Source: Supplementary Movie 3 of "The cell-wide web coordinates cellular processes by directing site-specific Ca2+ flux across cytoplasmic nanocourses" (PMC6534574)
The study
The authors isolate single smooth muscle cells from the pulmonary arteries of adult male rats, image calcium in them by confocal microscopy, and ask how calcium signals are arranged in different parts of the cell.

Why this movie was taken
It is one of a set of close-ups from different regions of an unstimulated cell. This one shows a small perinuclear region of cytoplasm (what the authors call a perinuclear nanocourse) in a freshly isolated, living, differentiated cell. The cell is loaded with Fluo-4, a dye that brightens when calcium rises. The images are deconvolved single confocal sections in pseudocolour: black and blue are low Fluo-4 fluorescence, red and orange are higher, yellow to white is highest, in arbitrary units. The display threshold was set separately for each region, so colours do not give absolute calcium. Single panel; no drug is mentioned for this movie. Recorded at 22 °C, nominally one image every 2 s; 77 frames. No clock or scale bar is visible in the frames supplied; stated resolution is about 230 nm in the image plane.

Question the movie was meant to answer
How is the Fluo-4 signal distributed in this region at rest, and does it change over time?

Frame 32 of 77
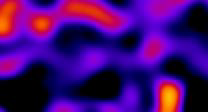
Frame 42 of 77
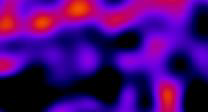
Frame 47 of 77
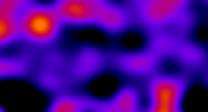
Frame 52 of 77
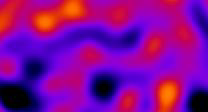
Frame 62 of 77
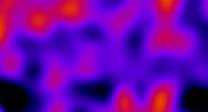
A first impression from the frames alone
The pattern turns inside out, from bright islands in a dark band to a connected signal with isolated dark holes, as the large strip-wide rises begin. Seen: in frames 1-29 a near-floor band cuts off the lower border. From frame 31 bridges cross it on and off. By frames 46-52 the signal is one connected mesh and the dark areas are separate pockets. The notes place the first large strip-wide rise at frame 52 and several more after it, with only a smaller one earlier at frame 23. Inference: connectivity and shared activity may be linked. Once released calcium is no longer fully buffered between sites, one site could recruit others by calcium-induced release, a percolation-like loss of confinement. The notes describe the bridges and the rises but do not connect them. A display floor combined with a rising background would produce the same topology change.

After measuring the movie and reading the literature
Dark band fills in, without sites synchronising
In one recording of one resting muscle cell, a dark gap in the calcium image fills in over about two and a half minutes while the bright spots fade, but the spots show no detectable gain in coordination, and an equally strong strip-wide flash comes before the gap fills, so nothing here shows calcium release spreading from site to site.

What cannot be tested comes first: this is one strip of one cell, a single deconvolved plane without raw data, so focal shift cannot be measured and no drug or buffer test can be run. The label 'artefact' is my leading reading, not a demonstrated cause.

The first reader saw a dark band break up into isolated holes and proposed that release sites had lost confinement and begun to recruit each other. The filling is real. The band sat at the floor to frame 29, flickered from frame 30 and filled durably around frame 47. With each frame cut at its own median, the dark phase spans the strip in 96% of frames 2-29 but 28% of frames 46-77. A uniform background does not explain this, because a fifth of the formerly dark pixels stay near zero while others overtake the strip median.

The bright signal did not become more connected by the fair measure: at matched area its largest piece shrank from 84% to 73%. It did grow at a fixed threshold of 30, as a raised floor would produce.

The link to shared activity is not supported. A strip-wide rise at frame 22, with the band intact, lifted 96% of above-floor pixels, against 94% at frame 52. It is the largest of the file relative to its neighbours, although frame 52 is larger against a running median, and big rises are more frequent late. Pair correlation moved from 0.32 to 0.34 around frame 46, well inside the null spread of 0.06, and near-site residual correlation fell. A large injected shared signal was detected; a small gain could be missed. The all-pairs residual test proposed by the first reader is fixed by arithmetic and says nothing.

What is seen is replacement of one pattern by another: early and late means correlate at 0.62, while each is internally reproducible at 0.97 or better. In-plane shift or warping does not recover the match. I favour a slow change of the sampled section with bleaching (about 45%), close to a real, possibly light-induced, rise of calcium or dye access (about 40%). Movie 7 shows the same contrast loss in 19 of 19 boxes but the topology change in only 12 of 19, and its pair correlation rises from 0.17 to 0.26 during drug exposure, which goes against a simple focal reading. Shorter resting movies end before the onset.

The passages and figures read do not report the filling. Percolation-like calcium spread is an established idea elsewhere.

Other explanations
1. Real slow rise of resting calcium or newly accessible dye, perhaps from light damage (about 40%). For: strip mean rises from about 30 to 50 late, against bleaching; filling starts at discrete places; in-plane motion fails to explain it. Against: no ratio or calibration, and a focal change cannot be separated from it. 
2. Noise and clipping in deconvolution alone (about 10%). For: lag-1 r falls 0.98 to about 0.8. Against: late mean pattern is reproducible (0.98). A uniform background alone fails: 21% of early-floor pixels stay below 10 while 23% exceed the late strip median. 
3. Percolation-like loss of confinement by calcium-induced release (about 5%). Raw pair correlation of 40 never-floored sites: 0.29 (frames 2-29), 0.37 (30-45), 0.34 (46-77); 0.32 before versus 0.34 after frame 46, circular-shift SD of the difference 0.06. The small rise is in the predicted direction but inside the null. Residual correlation of near sites (<30 px) falls, 0.16 to 0.11. An injected shared signal raised late r to 0.57, so a large gain would be seen; a small one could be missed. WARNING: the all-pairs residual after frame-mean removal (-0.024, -0.024, -0.025) is pinned near -1/(n-1) = -0.026 by the subtraction, so the refutation test the first reader proposed is uninformative in that form and I do not rely on it. The intensity-normalised residual (0.13 to -0.02, null SD 0.13) is not significant. In Movie 7 raw pair r rises 0.17 to 0.26, against my reading, but under drug. Recruitment faster than 2 s cannot be seen. EGTA-AM and receptor-block tests cannot be run.

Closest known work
Nearest opened: PMC6534574 (source): same movie, asynchronous confined hotspots; left over is the unreported filling of one band in one strip, cause unknown. PMC7587525 (opened at matching passages): senior author's review; same hotspots, 2-6 min limit from phototoxicity, notes that deconvolution leaves stray light; no topology change found. PMC3432517 (opened at matching passages): likens local-to-global calcium spread to percolation, for IP3 receptor signals in Xenopus oocytes by line scan; the idea is known there, and this movie adds no evidence for it. Titles and abstracts only: PMC2823777 and PMC4288706, PMC13762476.

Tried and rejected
Fixed, area-matched and mean-scaled thresholds (10); uniform offset (14); lateral shift and non-rigid warp as the cause (36, rejected); pair correlations with circular-shift null and injected control (11, 14, 36); all-pairs residual correlation (found uninformative by construction, 36); gain and offset of bright frames (11); drift (11) and foci centroids (14); saturation (5% of pixels in frame 1, gone by about frame 14; 1); repeated frames (none; smallest mean difference 12.5 units; 1); Movie 7 and Movie 1 box analysis (36); crop localisation (29, inconclusive). Movie 1's early pair correlation returned no value, so Movie 1 gives no synchrony comparison (36). A phototoxicity search returned nothing specific (25). Axial drift: not measurable.

